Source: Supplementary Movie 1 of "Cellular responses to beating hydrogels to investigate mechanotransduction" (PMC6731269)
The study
The authors make thin, soft hydrogel films on glass, patterned with parallel ridges and valleys. The gel is thermoresponsive (60/40 NIPAM/NEAM, volume transition near 37 °C) and contains gold nanorods that convert near-infrared light to heat. They grow L929 mouse fibroblasts on the coated gel and study how gel and cells respond to laser pulses.

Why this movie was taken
It is a basic test of the gel under an 808 nm laser (340 mW, 1 pulse per second, 100 ms on). It is brightfield, single panel, with no fluorescent marker; the laser is filtered from the camera. The long vertical stripes are the ridge and valley pattern; the frames do not label which is which. A drawn black ellipse probably marks the irradiated region, but this is not stated. The printed clock runs in real time from 0 to 7900 ms, about 100 ms per frame. Scale bar 200 µm. Which frames have the laser on is not marked.

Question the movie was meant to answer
Does the gel pattern change during pulsed laser exposure, and if so, where and with what timing?

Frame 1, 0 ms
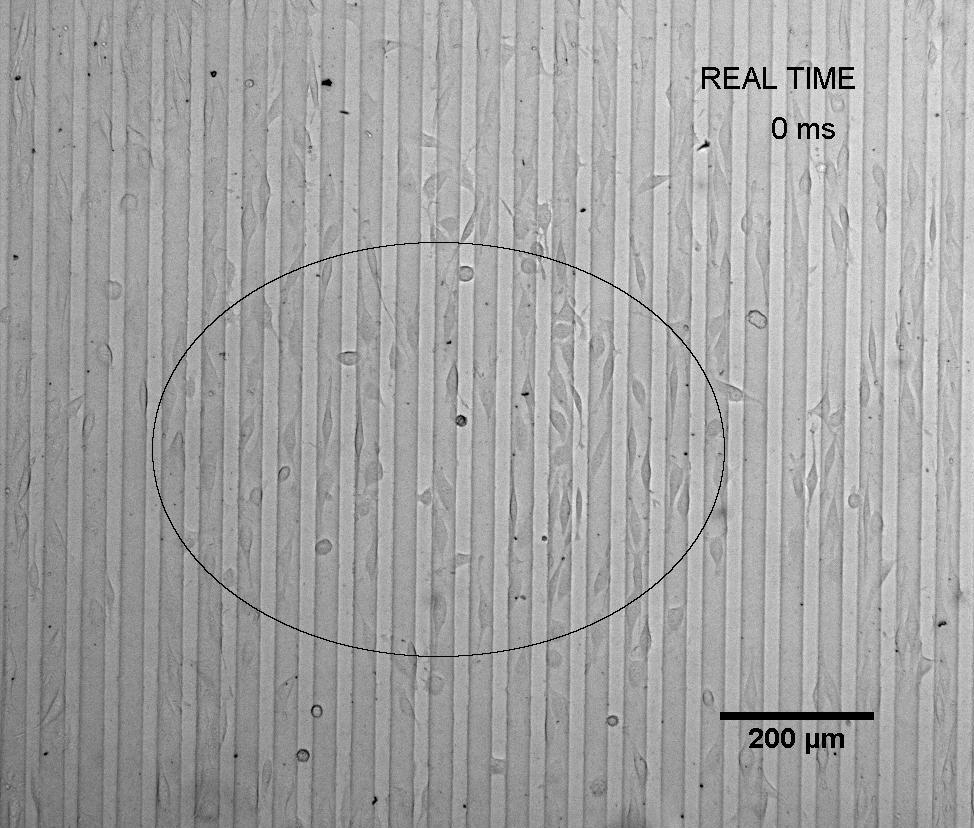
The system is a living layer of L929 fibroblasts on a soft gel that can act as a light-driven actuator. Below about 37 °C, the NIPAM/NEAM chains hold water and the network stays swollen; above it, they dehydrate, and the gel should expel water and shrink. Gold nanorods supply the heat by absorbing near-infrared light. Because a film this thin exchanges heat and water over short distances, it could plausibly contract and recover within each one-second cycle, pulling on cells through their adhesions. The experiment asks whether the pattern does move, whether the motion stays local, and whether it follows the pulses.

At this moment the gel is probably swollen and at rest, since the stripes run straight and evenly spaced, about 50 µm apart, with no distortion inside the ellipse compared with outside; one frame cannot confirm that the laser is off. Most fibroblasts have attached and spread into spindles along the stripes, mainly on the broader, darker bands, which fits contact guidance by the topography. A few cells are round, so they may be weakly attached, dividing or dying. Brightfield contrast comes from refraction at cell and gel edges, so it can reveal sideways movement but does not measure gel height directly.

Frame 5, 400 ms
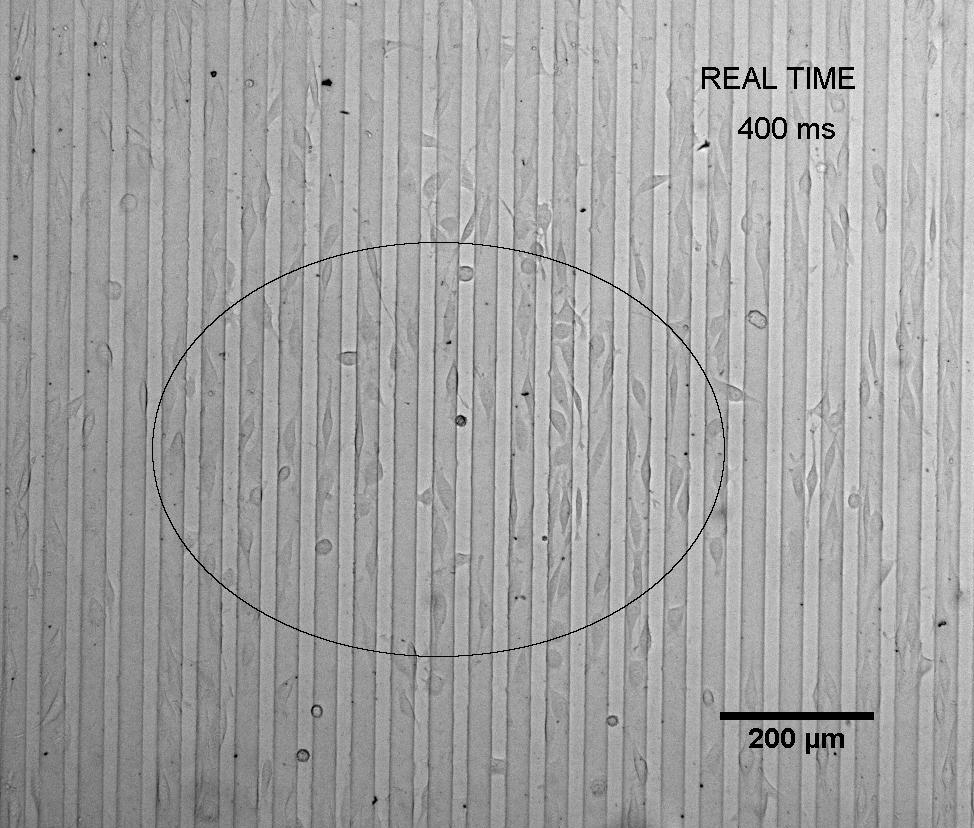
The gel has probably begun the first response of this record to heating. The pattern stays steady through 300 ms, then by 400 ms the ridge and valley borders become darker and crisper, by roughly half inside the ellipse and more weakly beyond it. That sudden onset, within one frame, fits a laser pulse arriving here, although the pulse itself is not marked. Nanorods would warm the network past its transition, and the chains would begin releasing water, which raises the polymer density and refractive index and changes the shape of the ridge walls. Warming also lowers the refractive index of water, which would strengthen the contrast at a wall without any movement, so contraction is not yet proven.

The fibroblasts lying within the bands keep their contrast as well as their positions and outlines, so the change sits at the sloping walls and is hard to explain by a focus shift of the whole image. The stripes show no clear sideways shift. Any strain reaching the cells is therefore small so far, and this is too early for an active cell shape change. Recovery before the next pulse would support a reversible gel response, but would not by itself rule out the optical explanation.

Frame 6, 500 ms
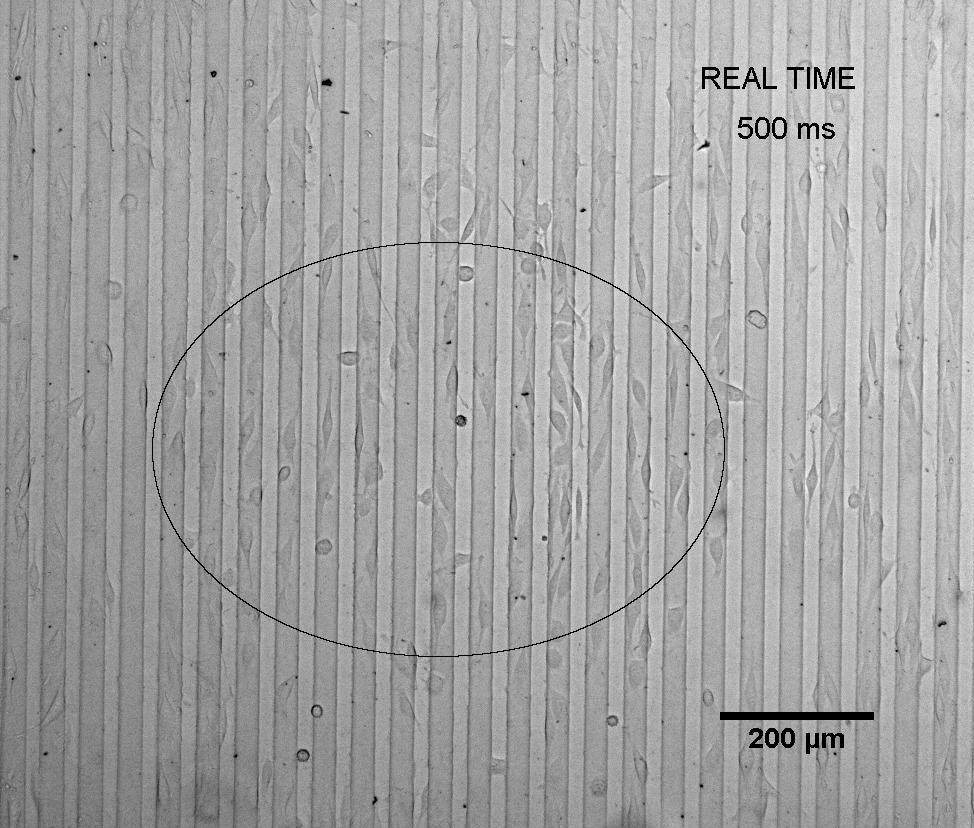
The gel has probably started to relax after the pulse, but is far from recovered. By 500 ms the ridge and valley borders inside the ellipse have lost only about a third of the darkening they gained at 400 ms. When heating stops, a thin film should lose heat to the glass and medium; once below the transition, its chains can rebind water and the network can reswell. The response therefore outlasts a 100 ms pulse, and frames this far apart cannot resolve its true onset.

Borders outside the ellipse have not followed: to its left and right they are about as dark as at 400 ms or slightly darker. Gel there seems to respond later or to cool more slowly, as expected if some of its heat arrives by spreading from the irradiated centre. A focus shift of the whole image would change both places together. A refractive effect of warm water could spread in the same way, so gel contraction remains unproven.

The stripes keep their spacing and the fibroblasts their positions, shapes and contrast, so no lasting deformation or cell retraction is visible. Repetition about one second later would tie this change to the laser.

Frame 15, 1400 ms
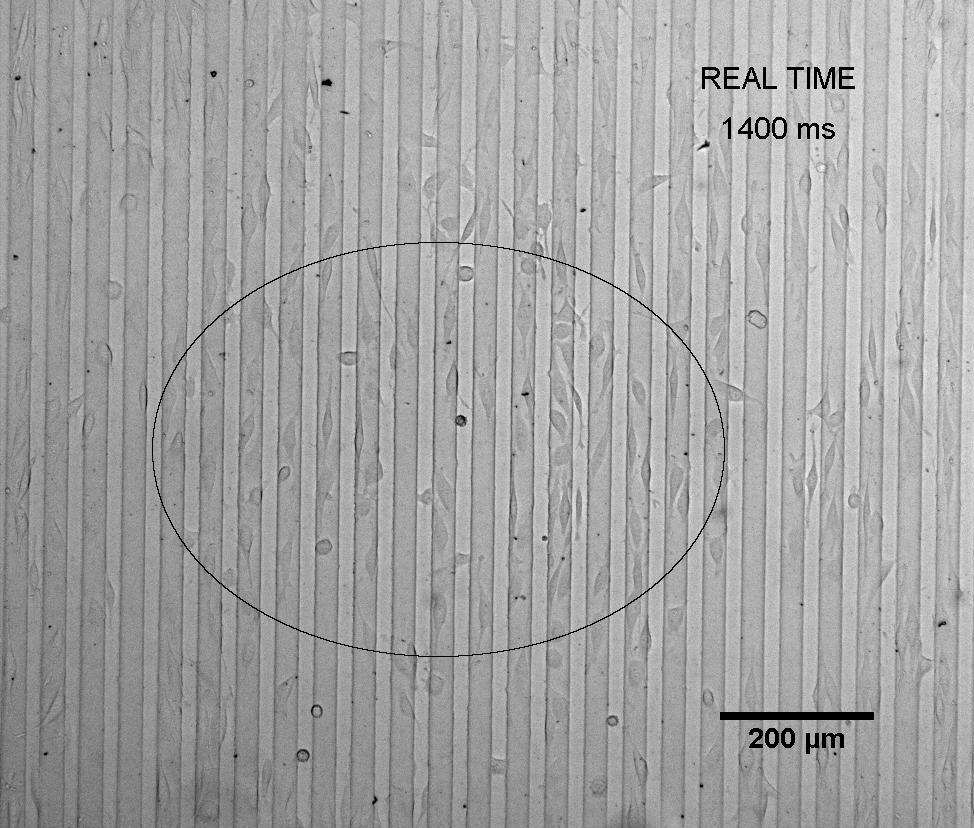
The gel has probably responded to a second laser pulse, having rested before it. After the first response its ridge and valley borders keep softening, from about a third of their peak darkening at 600 ms to their starting level by about 1100 ms, hold through 1300 ms, then are dark and crisp again at 1400 ms, most strongly inside the ellipse. The two sharp states at 400 and 1400 ms are one second apart, matching the pulse rate. This ties the change to the laser and makes a chance focus drift unlikely. The nanorods probably reheat the network past its transition, and the quiet phase suggests that heat and water re-equilibrate before the next pulse.

Warm water changing the contrast at the walls would keep the same rhythm, so the timing alone does not prove shrinkage. The fibroblasts inside the ellipse keep their positions, outlines and contrast while the walls around them darken, so they show no active contraction. No residual pattern distortion is visible before the second response, which supports reversibility.

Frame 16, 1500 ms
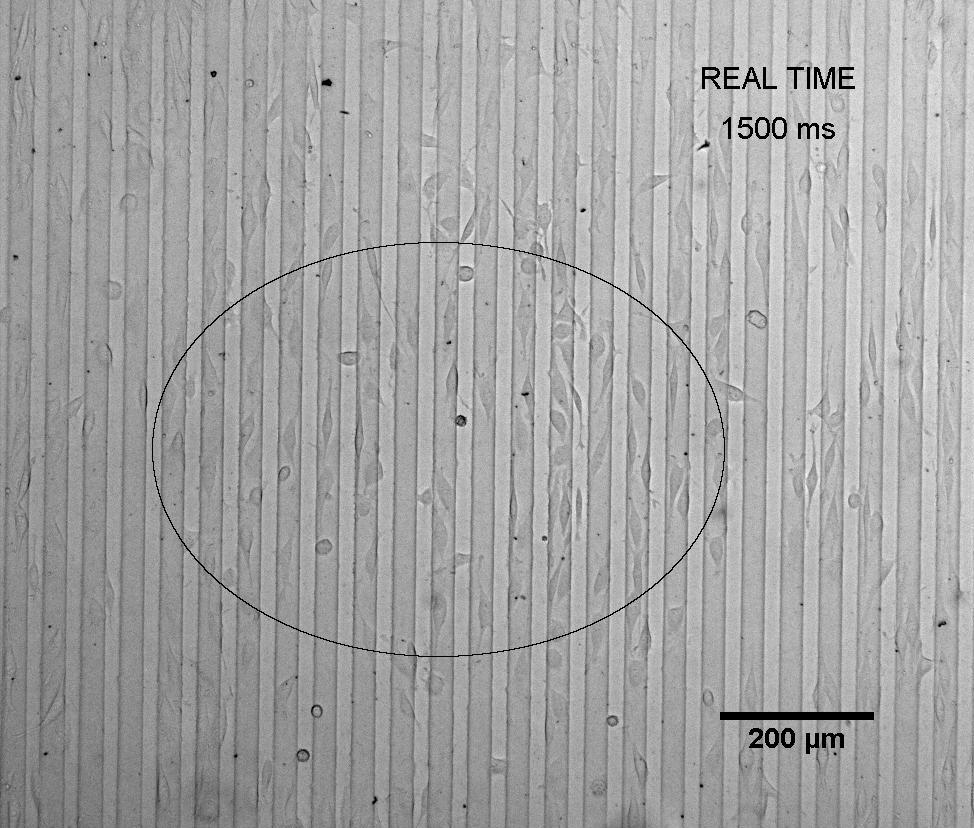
The gel has probably begun to relax after the second pulse, repeating the course of the first. Between 1400 and 1500 ms the ridge and valley borders inside the ellipse lose about a third of their added darkness, as they did one second earlier. The same partial recovery in two cycles points to a reproducible, reversible response. Once heating stops, the thin network probably cools into the glass and medium and takes water back up.

The borders change contrast without moving clearly sideways, while the fibroblasts on the bands between them hardly change. This would fit walls that change steepness or height as the gel sinks and rises, with the glass holding the film's width. A change in refractive index between gel and warm water would also act mainly at the walls and look similar. Borders well outside the ellipse stay about as dark as at 1400 ms, again as if heat were still reaching them or leaving more slowly. The fibroblasts keep their outlines and positions, with no visible detachment or retraction after two pulses.

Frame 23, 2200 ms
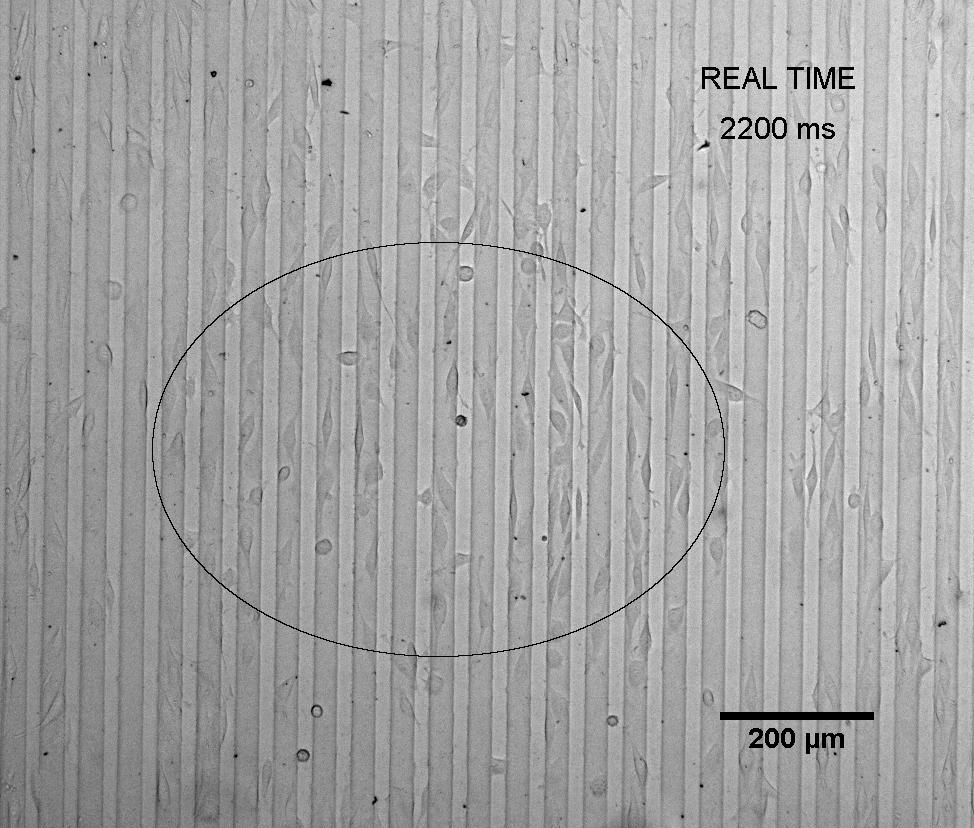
The gel is in the rest phase between pulses and has probably finished most of its relaxation. No new sharpening appears through 2200 ms, as expected if the next pulse comes near 2400 ms. The ridge and valley borders inside the ellipse fade from about two thirds of their peak darkening at 1500 ms to a third at 1600 ms and about a tenth at 1800 ms, and are level by about 2100 ms. Just outside the ellipse the decay is slower, with roughly a quarter to a third of the weaker response still present at 1800 ms.

This drawn-out tail could be water re-entering the network, since water moves through a gel far more slowly than heat does. Warmth lingering in the medium or spreading outward from the centre could look the same, so this does not settle the question of shrinkage.

The stripes keep their spacing, and the fibroblasts their positions and outlines, so two pulses have left no visible lasting strain or cell retraction.

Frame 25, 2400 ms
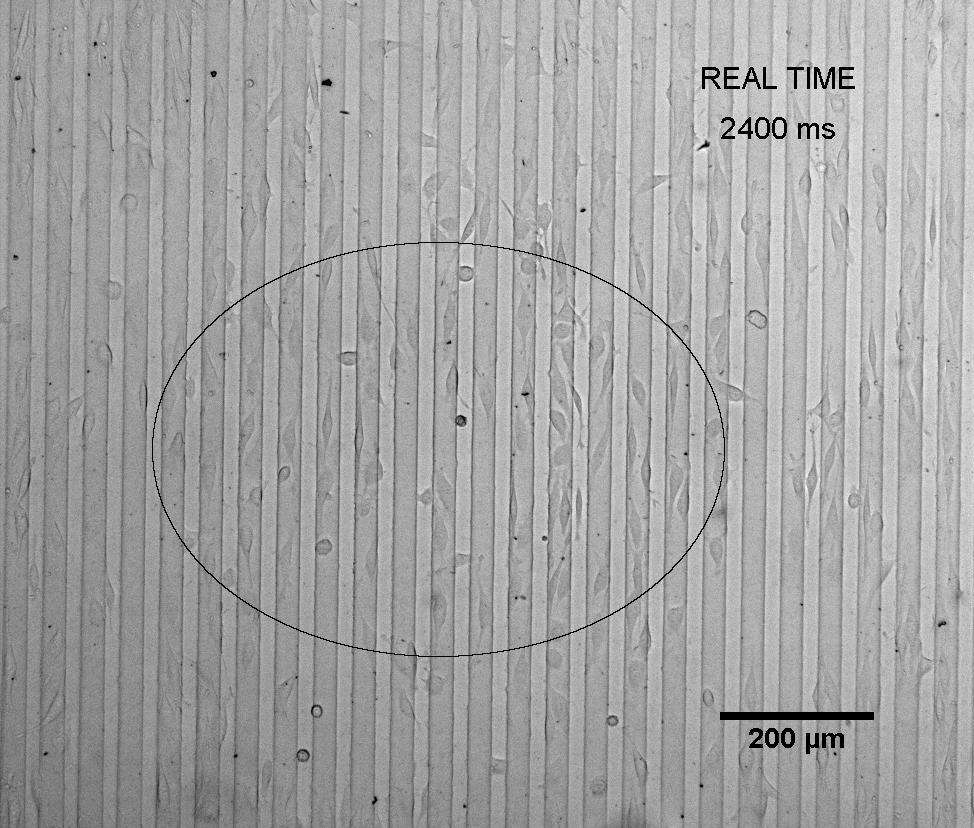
The gel has probably responded to a third pulse, at the predicted time. Its ridge and valley borders stay soft through 2300 ms, then turn dark and crisp by 2400 ms, most strongly inside the ellipse. Three onsets one second apart make the laser the clear driver. The third response looks about as strong as the earlier ones, so any slow tail of water re-entry did not noticeably weaken it.

Borders roughly 200 µm outside the ellipse also sharpen, more weakly. Heat diffuses about that far through water in 100 ms, so warmth could begin to reach this gel, although the beam's outer edge could do the same. The response is therefore centred on the ellipse rather than confined to it.

Spindle, round and spread cells hold their positions, and cells within the bands keep their contrast; the band spacing is constant and any change of band width is no more than about 1 µm. Any gel movement is probably mainly vertical, with little sideways strain on the cells, but brightfield still cannot separate this from a refractive change at the walls.

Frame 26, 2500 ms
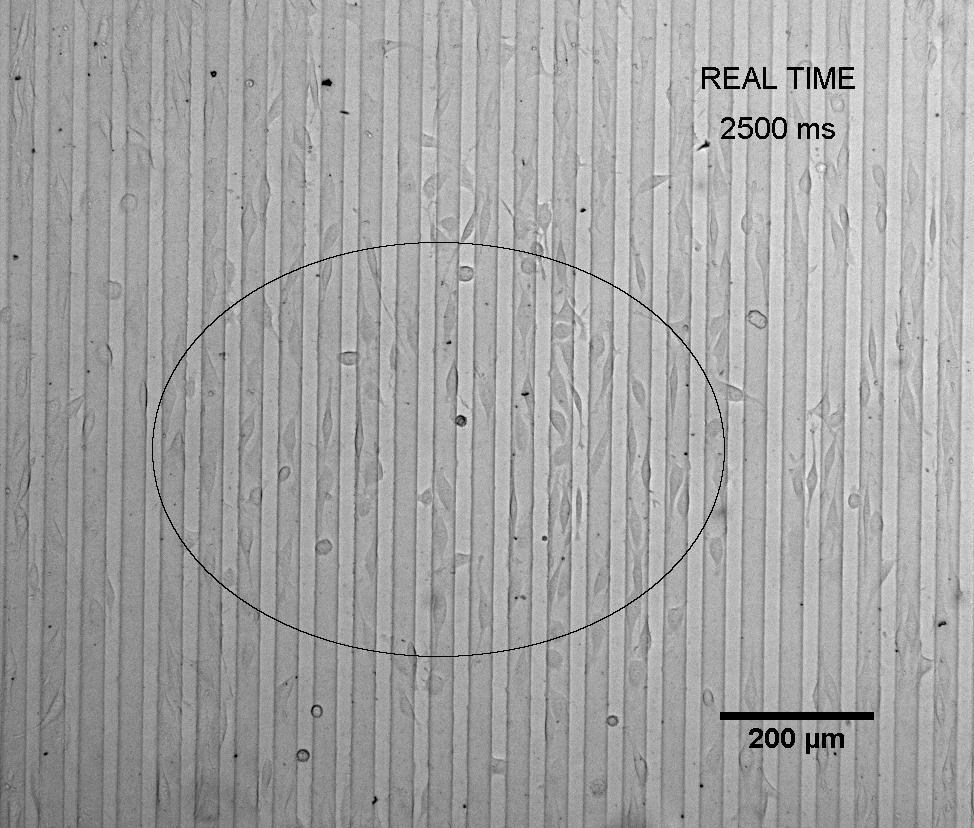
The gel has probably begun relaxing for a third time. Between 2400 and 2500 ms the ridge and valley borders in the ellipse lose about a third of their added darkness, as after the first two pulses, and remain clearly crisper than at rest.

This speed still limits the mechanism. In other work a 0.84 µm film of a similar gel on heated gold reswelled with a time constant near 5 ms, and more slowly when held close to its transition [PMC9059119]. Since that time should grow with the square of thickness, water could re-enter only about 4 µm of such a gel in 100 ms, so a thin film or a surface layer could recover on this scale. Cooling water regaining its refractive index would have no such limit, so refraction remains a serious alternative.

Borders well outside the ellipse do not fade with the centre: beside it they stay at or slightly above their 2400 ms darkness. That lag is what heat spreading from the centre should produce, although weak direct heating followed by slower cooling could add to it.

The fibroblasts keep their positions, outlines and thin processes, showing no detachment or retraction.

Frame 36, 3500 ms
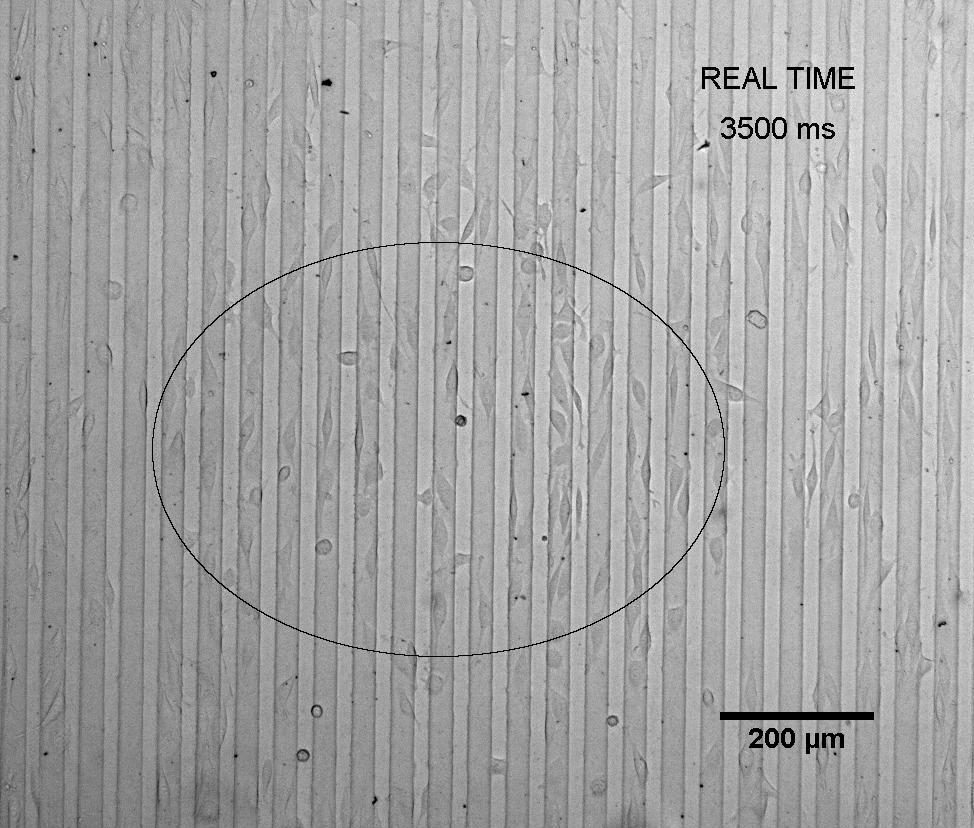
The gel has probably responded to a fourth pulse and is already relaxing from it. Its ridge and valley borders finish softening between 2700 and about 3100 ms, stay soft through 3300 ms, are darkest at 3400 ms and by 3500 ms have lost about a third of that darkening, most clearly inside the ellipse. The onset at 3400 ms keeps the one-second rhythm, so 3500 ms shows early recovery rather than the peak.

After the third pulse, about two thirds of the darkening was still present at 2500 ms and about a fifth at 2700 ms, so recovery takes several hundred milliseconds. Such a decay leaves time for water to re-enter a thin network, but cooling medium could fade over the same time, so refraction remains possible.

The fibroblasts keep their positions, processes and contrast, and the stripes their spacing, so repeated heating has caused no visible retraction or lasting sideways strain.

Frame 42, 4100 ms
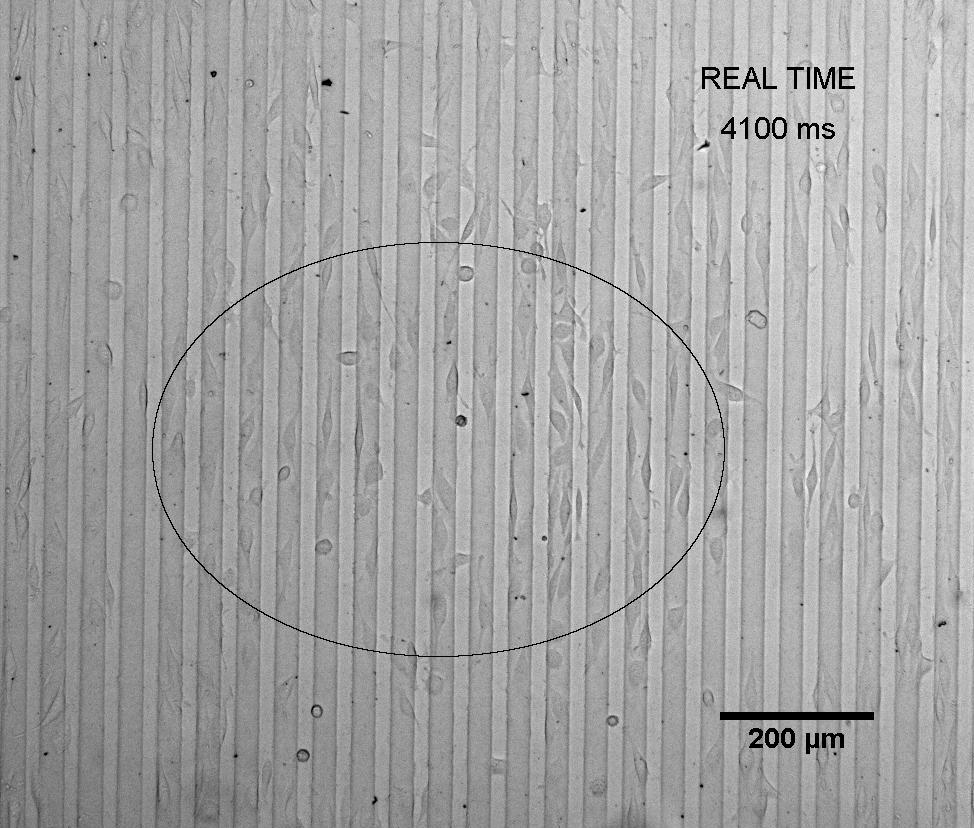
The gel has probably relaxed from the fourth pulse and reached another rest phase. The ridge and valley borders in the ellipse fall to about a third of their peak darkening by 3600 ms, a fifth by 3700 ms and about a tenth by 3800 to 3900 ms, and are close to level at 4000 to 4100 ms. Recovery is thus a smooth decay that slows as it goes. Once the nanorods stop heating, the network probably cools first and then takes water back up; a warm medium cooling could follow the same course.

Gel roughly 200 µm beyond the ellipse also ends with softer borders but gets there later, still holding about half of its weaker response at 3700 ms. That fits heat spreading out from the centre better than a change of focus. The fibroblasts keep their positions and processes, and the bands their spacing, so four cycles have left no visible sideways strain or retraction.

